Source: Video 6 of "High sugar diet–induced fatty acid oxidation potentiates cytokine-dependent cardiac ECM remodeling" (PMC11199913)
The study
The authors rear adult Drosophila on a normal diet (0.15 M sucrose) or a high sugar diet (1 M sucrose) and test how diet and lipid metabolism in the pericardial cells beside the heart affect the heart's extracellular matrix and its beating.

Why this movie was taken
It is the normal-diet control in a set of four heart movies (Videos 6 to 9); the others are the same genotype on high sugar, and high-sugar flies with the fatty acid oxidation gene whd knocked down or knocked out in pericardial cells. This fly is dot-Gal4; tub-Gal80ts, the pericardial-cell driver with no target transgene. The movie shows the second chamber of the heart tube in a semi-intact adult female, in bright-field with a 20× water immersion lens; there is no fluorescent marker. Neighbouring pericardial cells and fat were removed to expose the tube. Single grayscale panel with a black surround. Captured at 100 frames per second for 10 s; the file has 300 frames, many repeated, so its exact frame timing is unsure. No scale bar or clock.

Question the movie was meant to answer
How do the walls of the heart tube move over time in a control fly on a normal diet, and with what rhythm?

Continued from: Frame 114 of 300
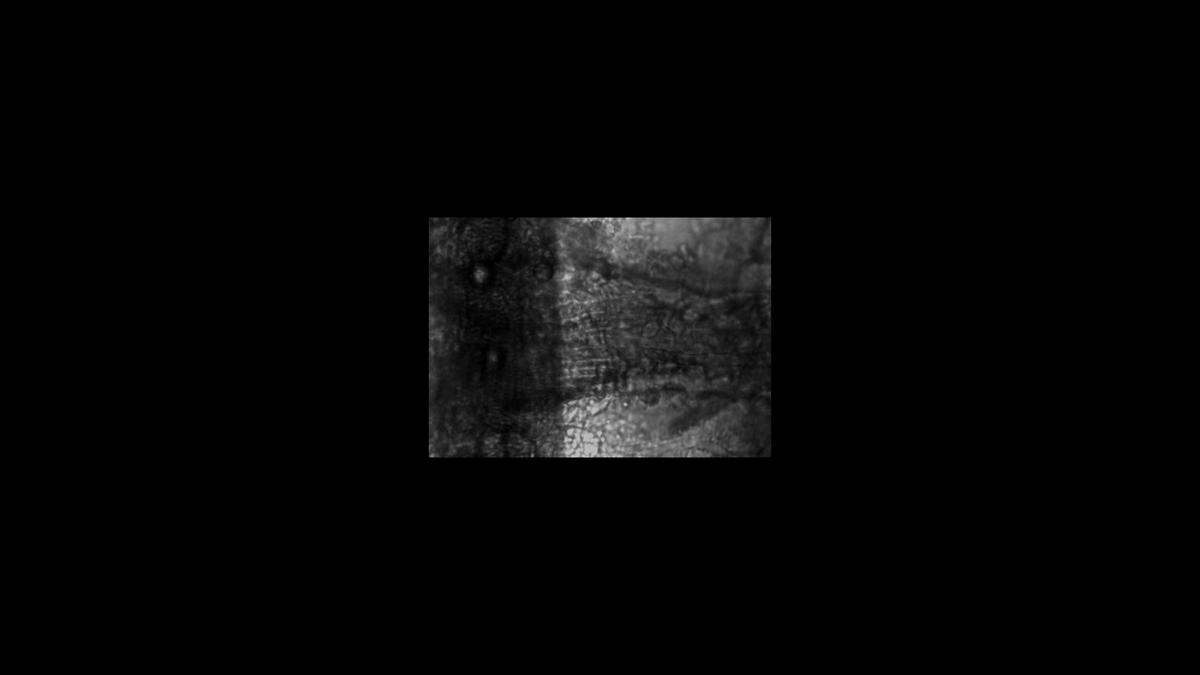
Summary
The heart of this normal-diet driver-control fly works as a myogenic pump: cardiomyocytes shorten, squeeze the tube, then release it to recoil, probably helped by matrix and alary attachments. The movie opens in systole. The second chamber reopened near frames 6, 21, 36, 51, 66, 81, 96 and 110, and contracted near frames 16, 31, 46, 61, 76, 91 and 105. Each contraction covers half its travel within a frame, deepens for two more, then the walls spring out and settle. The tube stays contracted about five frames and relaxed about ten. It narrows by about a third mid-chamber and a fifth at its narrower end, and resting width holds from frame 8 to 114. If 300 frames span 10 s evenly, a 15-frame beat lasts about 0.5 s. The heart also slides along its axis in brief pulls that recur about every 16 to 17 frames and so drift through the beat.

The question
The walls of the second chamber move in and out together but unequally, switching between a brief systole (frames 1, 32) and a longer, wide diastole (frames 8, 70, 114). Contraction onsets are 15 frames apart for five intervals, then 14; through frame 300 all 20 onsets stay 14 to 16 frames apart, averaging 14.8, with no long pause or skipped beat. Even playback would give about 2 Hz, within the 1–3 Hz reported for semi-intact hearts of young flies [PMC5459509]. The movie answers clearly for pattern and regularity, and partly for rhythm, because uncertain frame timing leaves real rate and speeds unsure. One control fly cannot show what sugar or whd changes; that needs Videos 7 to 9.

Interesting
1. The lengthwise pull has its own rhythm. It peaks near frames 4, 20, 37, 53, 69, 86 and 104, moving from late systole through mid-diastole to just before contraction, and it keeps cycling through the beat to the end of the file. In the other normal-diet control of this genotype (Video 3), a smaller lengthwise shift stays locked to the beat. Here a second pacemaker driving another part of the heart, or ventral longitudinal or body-wall muscle, could pull on this chamber (sure of the separate timing, unsure of the source). Test: image calcium in cardiomyocytes and longitudinal muscle along the whole heart.

2. One wall travels about two-thirds as far as the other. Uneven matrix or alary tethering could explain this, as could a tilted tube (fairly sure of the asymmetry). Test: image Pericardin and alary muscles in three dimensions, then cut one side's attachments.

3. Both ends of the chamber contract within the same frame, but the narrower end reopens up to a frame later. Slower calcium removal there, stiffer attachment or the lengthwise pull could hold it back (moderately sure of the lag, unsure of cause). Test: record cardiomyocyte GCaMP and wall position at both ends in original 100-frames-per-second data.

